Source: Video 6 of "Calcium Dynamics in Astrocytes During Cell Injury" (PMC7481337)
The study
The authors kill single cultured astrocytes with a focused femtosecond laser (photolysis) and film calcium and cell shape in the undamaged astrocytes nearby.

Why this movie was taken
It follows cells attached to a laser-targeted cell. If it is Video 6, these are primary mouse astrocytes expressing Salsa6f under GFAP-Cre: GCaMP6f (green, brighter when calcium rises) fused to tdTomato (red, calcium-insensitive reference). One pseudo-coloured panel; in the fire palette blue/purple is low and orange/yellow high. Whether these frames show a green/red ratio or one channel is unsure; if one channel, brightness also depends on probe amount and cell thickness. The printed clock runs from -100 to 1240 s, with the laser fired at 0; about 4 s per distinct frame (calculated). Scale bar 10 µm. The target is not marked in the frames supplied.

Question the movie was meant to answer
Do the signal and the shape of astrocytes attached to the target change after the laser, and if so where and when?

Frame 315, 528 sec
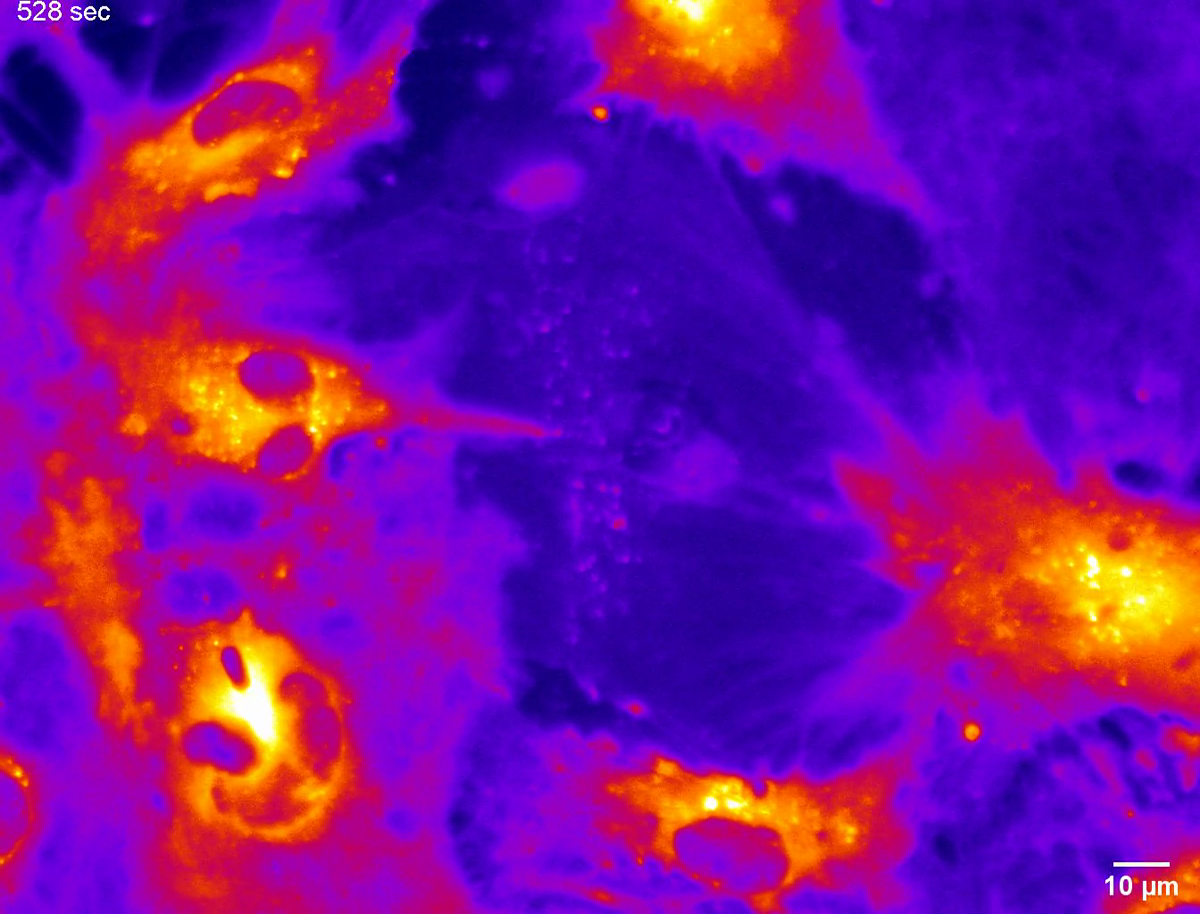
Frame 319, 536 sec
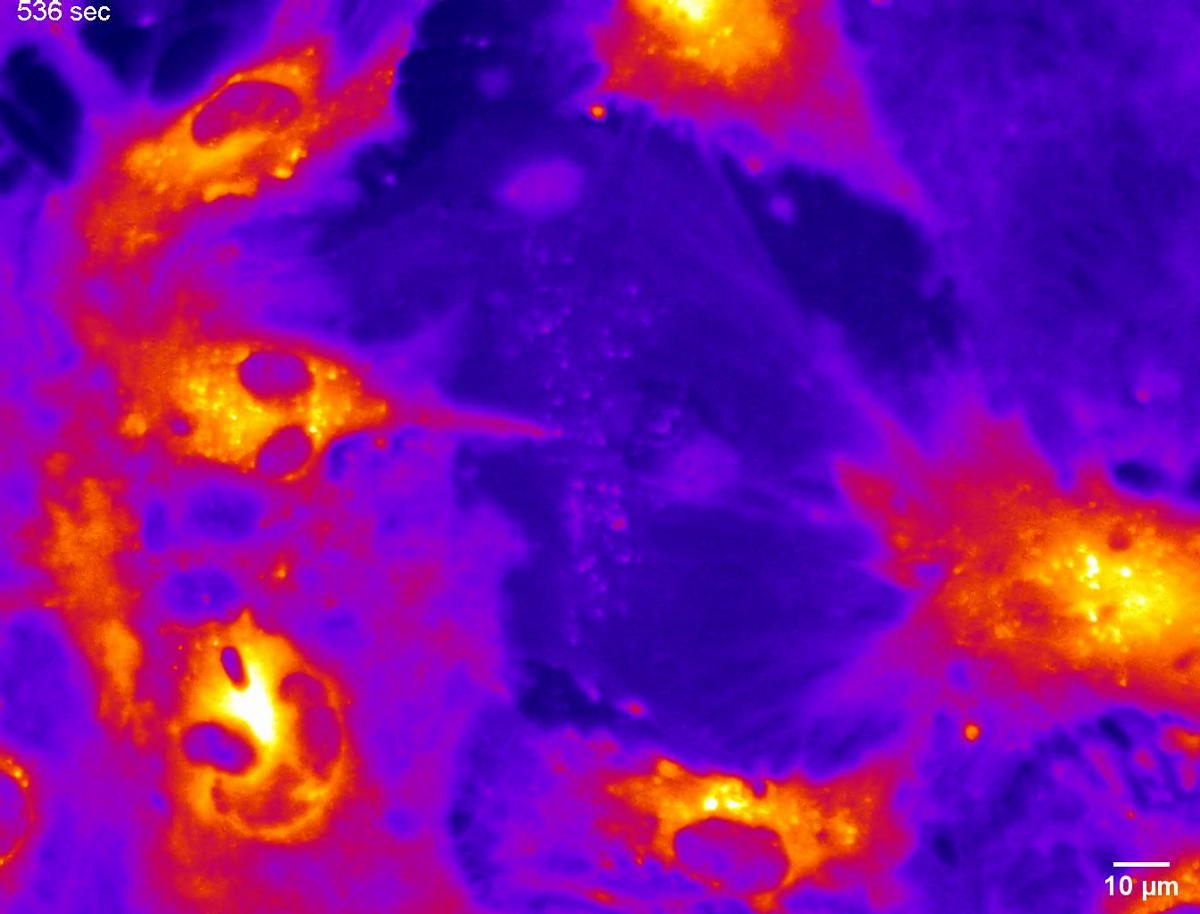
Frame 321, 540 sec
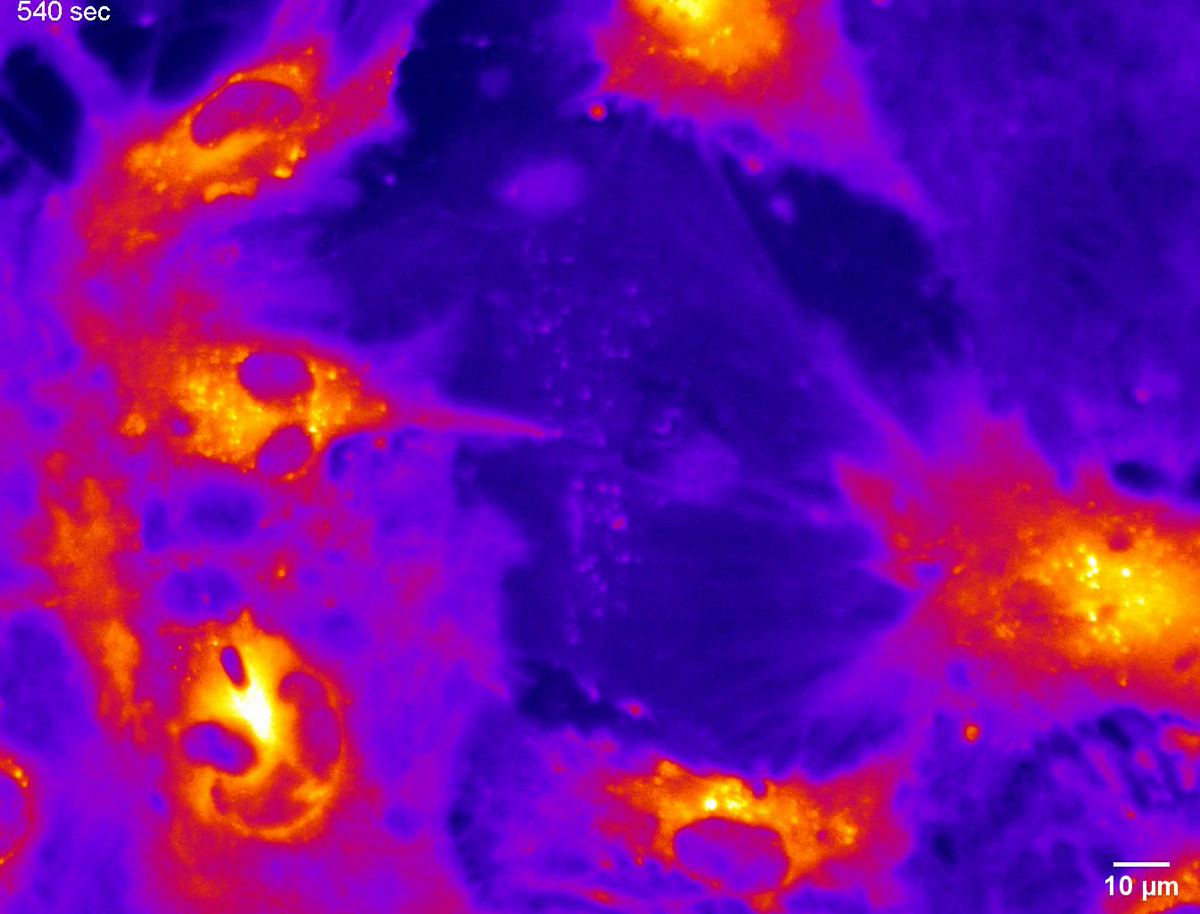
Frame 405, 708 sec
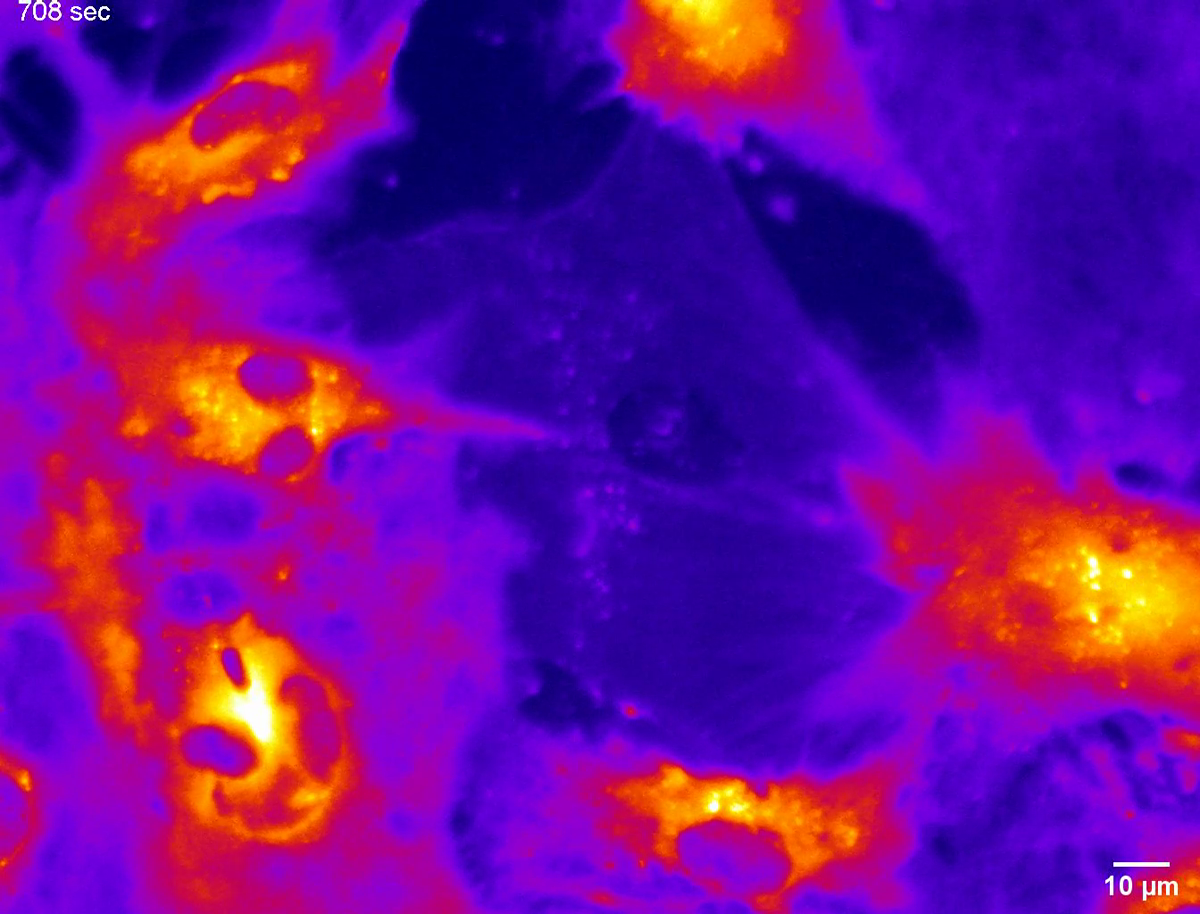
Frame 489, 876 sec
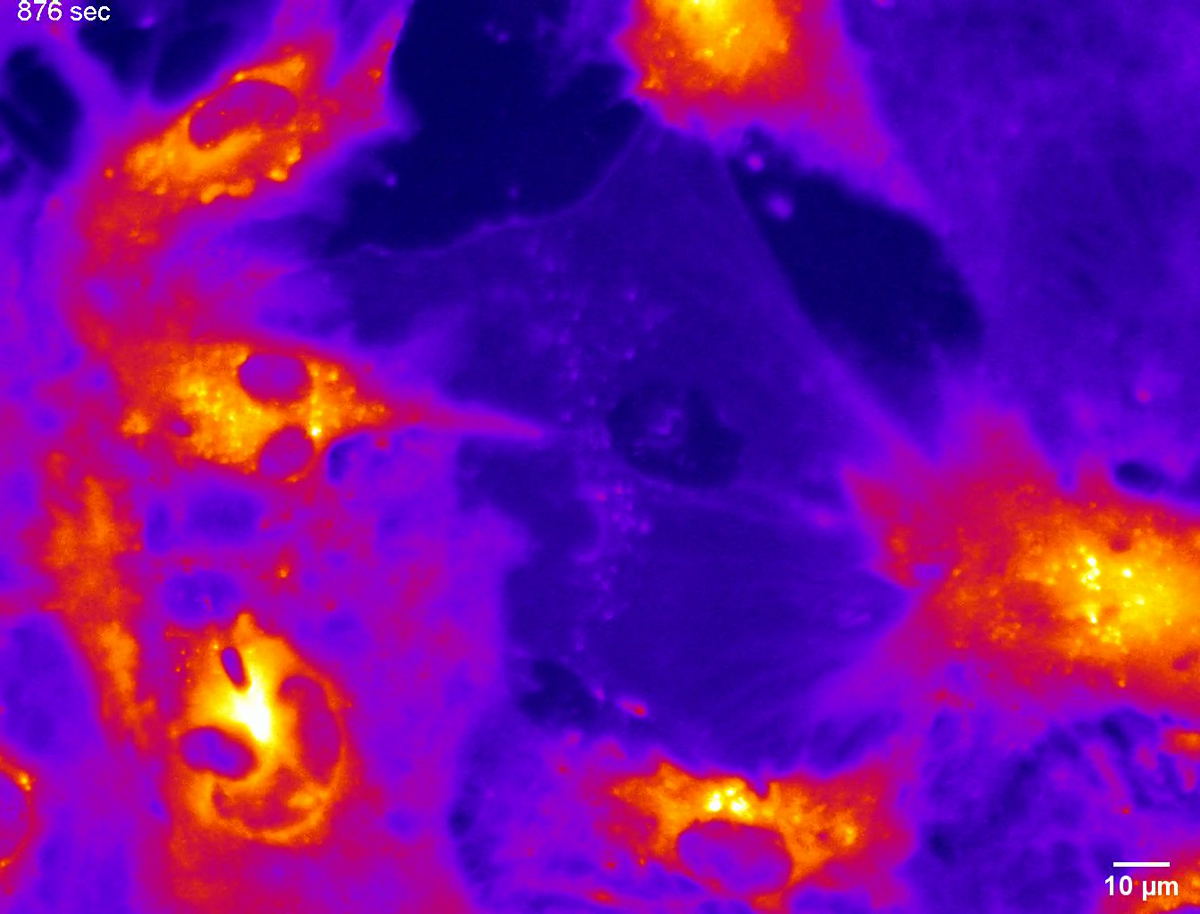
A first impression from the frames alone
The laser-hit cell seems to lie over a living, almost unlabelled cell that survives. Frames: once the target and the upper sheet have drained, a continuous dim sheet with its own borders is seen crossing the whole target site. Its upper margin later advances and folds repeatedly. The streaks were already visible beside the target before the shot. Knowledge: femtosecond damage can be confined in depth. Inference: a weakly expressing astrocyte or a Cre-negative cell was hidden under or around the target and was its closest neighbour, although nearly invisible to the probe. The rival idea is that the sheet is the target's own resealed lamella, which would be more surprising.

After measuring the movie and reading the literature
A faint cell sheet remains at laser target
In this one movie, when the laser-killed astrocyte and the cell above it fade, a faint thin sheet that was probably there beforehand remains across the site, and its upper-left edge keeps ruffling until the movie ends about 11 minutes later.

The tests that would identify the sheet's owner cannot be run on this movie: there is no z-stack, membrane or viability dye, or red channel. The one physiological test, whether the sheet shows its own calcium rise, was inconclusive. Its streak contrast rose at the shot with one template but not with the other, and overall brightness doubled even in a cell-free corner.

What is seen, at one site in one movie, is a dim continuous sheet left across the target area once the laser-hit cell and the cell above it lose their signal. It was probably there beforehand. In 4 of 4 windows beside the target the level, relative to an undisturbed dim cell, was 0.89-1.01 before the shot and 0.82-0.90 at the end, while the target fell from 3.39 to 0.91 and the upper cell from 1.89 to 0.81. Areas bared by the upper cell ended near 0.5. The simplest reading is brighter cells overlapping a dim layer. Texture supports this less well: streaks persist in 1 of 3 windows.

The upper-left margin folds inward repeatedly and protrudes again after 1150 s, while the north-east border shifts only 4-5 px. That suggests living lamella. On the left the net movement is retreat, so the first reader's 'advances' holds only in part.

Ownership is open. A separate dim cell is my first choice, at about 60%. The lower streaks fan from the bright right-hand cell, so the sheet may be a neighbour's lamella. A seam suggests there may be more than one cell. The dark patch over the target's nuclei could be a displaced sheet, damage or a nucleus. Widefield imaging does not say which cell lay on top, and confinement of the laser in depth is untested. Two grain tracks in the target column drift 6-8 µm, but a second group hardly moves.

Nothing similar was found in 0 of 5 other movies; only movies 4 and 5 are informative, and their display could hide dim cells. Movie 2 shows that a dead target can leave a granular ghost, which helps the residue rival for the grains, less so for a folding edge.

The source paper pictures this field in Figure 1C as the GCaMP6f signal, with the sheet visible at 9.5 and 13.5 min, but the text read does not mention it. Figures 3-6, 8-10, 12 and Image_2 remain unopened. Overlap of flat cultured cells is ordinary, so what remains is a modest, single case and a caution that dim contact neighbours may go unscored.

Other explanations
Thin lamella of a visible neighbour, about 20%: the lower streaks fan from the bright right-hand cell, so the sheet could be its lamella rather than another cell. Against, a sharp step in brightness at that cell's border. Not tested. 
Target's own resealed lamella, about 10%: for, the dark patch covers the target's nuclei, and 2 of 3 windows changed texture. Against, 4 of 4 windows kept their level while the adjacent column drained, the sheet extends under the separate upper cell, and targets in movies 4 and 5 drain to displayed black. 
Residue or ghost of the dead cells, about 7%: for, the movie 2 target leaves a lasting granular ghost, and the grains here look alike. Against, the margin folds and protrudes again, and the window level preceded the shot. 
Glare or display artefact, about 3%: against, sharp borders, a folding edge, bare areas darker than the sheet in the same frames. 
One cell or several: cannot tell; a seam divides the upper triangle from the lower fan. 
Dark patch: corpse displacing the sheet, laser damage to the sheet, or the sheet's own nucleus; cannot tell.

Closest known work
Nearest opened: PMC7481337 (source). Same field in Figure 1C, with the sheet visible but not discussed in the text read; reports neighbour calcium rise and phagocytosis. Left as new: only the description of this one sheet and its edge. 
PMC7686466 (opened only at word-search passages): ruffling and vesicles in an astrocyte beside a lysed one; no overlapping sheet in those passages. 
PMC5927416 (abstract only): laser-killed astrocytes phagocytosed by near-by astrocytes; the abstract opening does not mention an overlapping cell. 
PMC8784505 (abstract only): cryptic lamellipodia in epithelial cells; no cell killing. 
PMC3590135 (abstract only): collateral damage around femtosecond cuts in worms. 
No search result opened settles how often cultured astrocytes overlap; that this is ordinary is general knowledge.

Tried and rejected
Calcium rise in the sheet: claimed in the first draft, withdrawn because it appears with the late template only. Streak continuity in the 2 other right-hand windows: failed (r 0.16, -0.18). Simple margin advance: rejected, since parts retreat by up to about 22 px. Edge readings at x=250-280 before about 640 s are unreliable because a fading bright oval confuses the threshold. Nucleus of the sheet: the dark patch exceeds the target nuclei and cannot be assigned. Whole-sheet flow: rejected, the fan and northern grains hardly move. All 40 calls are used, so no further test or figure could be added in this revision.

